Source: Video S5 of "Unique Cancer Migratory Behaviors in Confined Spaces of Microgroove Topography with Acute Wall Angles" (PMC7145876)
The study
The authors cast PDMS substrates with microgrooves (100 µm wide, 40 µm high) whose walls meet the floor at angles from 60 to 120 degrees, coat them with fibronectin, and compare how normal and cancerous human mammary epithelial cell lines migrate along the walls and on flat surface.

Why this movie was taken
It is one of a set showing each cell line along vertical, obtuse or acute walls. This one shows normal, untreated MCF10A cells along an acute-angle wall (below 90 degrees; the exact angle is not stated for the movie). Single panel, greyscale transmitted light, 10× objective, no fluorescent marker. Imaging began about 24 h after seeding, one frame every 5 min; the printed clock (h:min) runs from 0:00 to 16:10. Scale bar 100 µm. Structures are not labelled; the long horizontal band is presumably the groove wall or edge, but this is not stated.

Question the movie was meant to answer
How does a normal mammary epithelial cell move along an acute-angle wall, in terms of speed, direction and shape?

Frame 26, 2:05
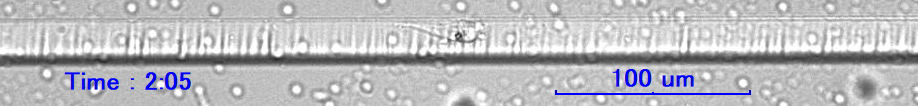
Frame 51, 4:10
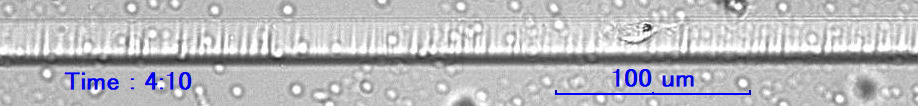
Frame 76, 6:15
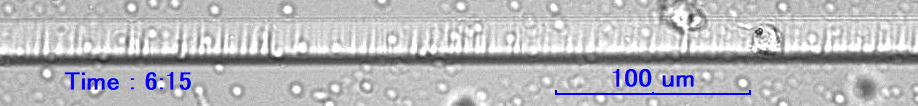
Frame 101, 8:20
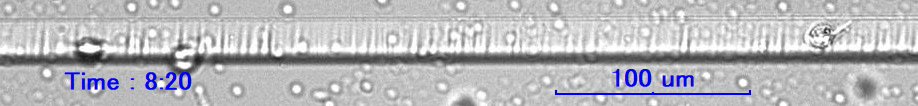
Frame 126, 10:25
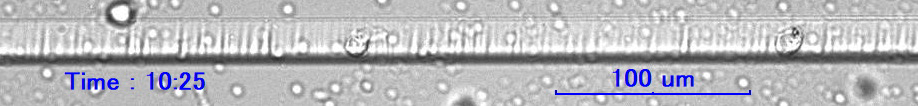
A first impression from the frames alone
Stretch, stall and one-ended release: the end that fails sets the direction of the next step. Seen: both cells repeatedly draw out to about 50-100 µm with a process at each end along the thin edge and gain little ground. One process then vanishes and the body jumps up to about 30 µm within one or a few 5-min frames, forward (7:05-7:10, 14:45-14:50) or backward (2:45-2:50, 6:10-6:15, 12:20-12:25). The jumps are several times faster than the average run. Established: adhesion failure under actomyosin tension makes cells recoil. Inference: on this corner direction may be chosen by which anchored end fails first, more than by a steady front, so a guidance cue that aligns the cell would also cost it persistence. The length before release varies widely, so a simple length threshold looks unlikely.

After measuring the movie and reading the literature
Stretched cells jump when one end lets go
Two cells crawling along a sharp groove corner repeatedly stretch out at both ends, stall, then let go at one end and move toward the other, a known stick-slip behaviour that the paper itself attributes to its cancer cells although this movie is captioned as normal cells.

What causes the turn was not tested: at 5 min per frame, without a force or adhesion readout, the order of tip loss and body movement is unknown.

Two cells in Video S5 move along the thin line that is presumably the acute corner. Each alternates between a compact run behind one leading process and a spread state with a process at each end. While spread, the body hardly moves, a median 1.5 um per frame, and the cell reaches 35-101 um. One process then disappears between consecutive frames and the body jumps a median 16 um, at most 32 um, toward the other. I counted 24 collapses (frames). Drift and repeated frames cannot explain them. The observation is real, but jumps average 1.6 times cell 1's run speed and only 7 of 23 reach twice it.

The interpretation is partly supported. Counting two-step releases once, the first end to fail predicted the next run in 19 of 21 episodes. In both misses, at frames 25 and 40, the right end failed first, the body recoiled 8 um left, and the cell went right once the left end also let go. That the last attached end decides fits all of these but is post hoc. Three measurements go against release alone choosing direction: prior motion already agreed with later motion in 16 of 23 events, only 7 of 23 were reversals, and the longer arm failed in 13 of 23, about chance. A prior polarity change remains possible.

The behaviour is known. The source paper describes bidirectional stretching, adhesions and myosin IIA at both ends, a tug-of-war ending in reversal, and rescue by blebbistatin in MDA-MB-231. A review of one-dimensional migration describes the same family of states and reversals. It is not shown to be specific to acute corners: Fig S5 has a two-ended MDA-MB-231 cell at 90 degrees.

The label is the odd part. The paper says normal cells run one way and invasive cells oscillate, citing S5 and S6. The files show the reverse: S5 oscillates, S6 runs mainly straight, with brief stretches. Cell 1's run speed and shape fit the paper's MDA-MB-231 data better. Against a swap, cell 2 ran at 65 um/h, the MCF10A value, and S6 at roughly 100 um/h. I put a swap at 60-65%. Fig 4 and Video S2, which bear on this, were not viewed.

Overall: a clear example of known stick-slip reversal, and a reason to check with the authors before citing this movie as normal-cell behaviour.

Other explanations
1. Polarity changes first and the old front then lets go: not excluded, about 40% as a contributing cause. For: 16/23 releases continue the motion of the 3 frames before; reversing runs at 75, 95 and 161 were already drifting 11-13 um the same way. Against: at 34, 149 and 183 prior motion was small (-1, +4, -6 um) and then the body jumped 11-26 um.
2. Contact with other cells: about 5% as a general cause. For: at frames 78-80 the left process touches a bright round cell, then lets go. Against: most releases show no neighbour in contact.
3. Drift, focus or repeated frames: excluded.
4. Caption correct and these MCF10A cells are atypical: about 35-40%, the complement of the swap reading.
5. Fixed length threshold: not supported, 35-101 um.
6. Specific to the acute corner: not shown. Fig S5 has an untreated MDA-MB-231 cell stretched at both ends on a 90-degree wall, and 1D lanes give the same behaviour.

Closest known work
PMC7145876 (source, opened): same stretching, tug-of-war and reversal on acute walls, assigned to MDA-MB-231; no event-level score of the failing end.
PMC11062138 (opened; 2024 review of migration on 1D lanes): nearest independent paper. Stick-slip clutch at both ends, spread states with oscillating ends, transitions to moving states, spontaneous reversals, and long-lasting rearward protrusions raising the chance of reversal, in MDA-MB-231. Differs in using flat lanes, not a corner. It cites Hennig et al. 2020 and Amiri et al. 2023, which I did not open; the Hennig title is from memory and a check did not return it.
PMC12176162 and PMC9395190: search results only, not opened.
Left as new: only the event count in two cells and the caption mismatch.

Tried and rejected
Automated tip segmentation was too noisy (merges with wall texture and neighbours), so tips were read by eye. Rejected: longer arm fails first (13/23); fixed release length (35-101 um); first failing end always sets direction (2 misses in 21 episodes). Searches 35 and 36 gave mostly irrelevant papers. Corrected from my first draft: failing ends are 10 right and 13 left, not 11 and 12; two-step releases are now counted once; S6 is no longer described as wholly straight.

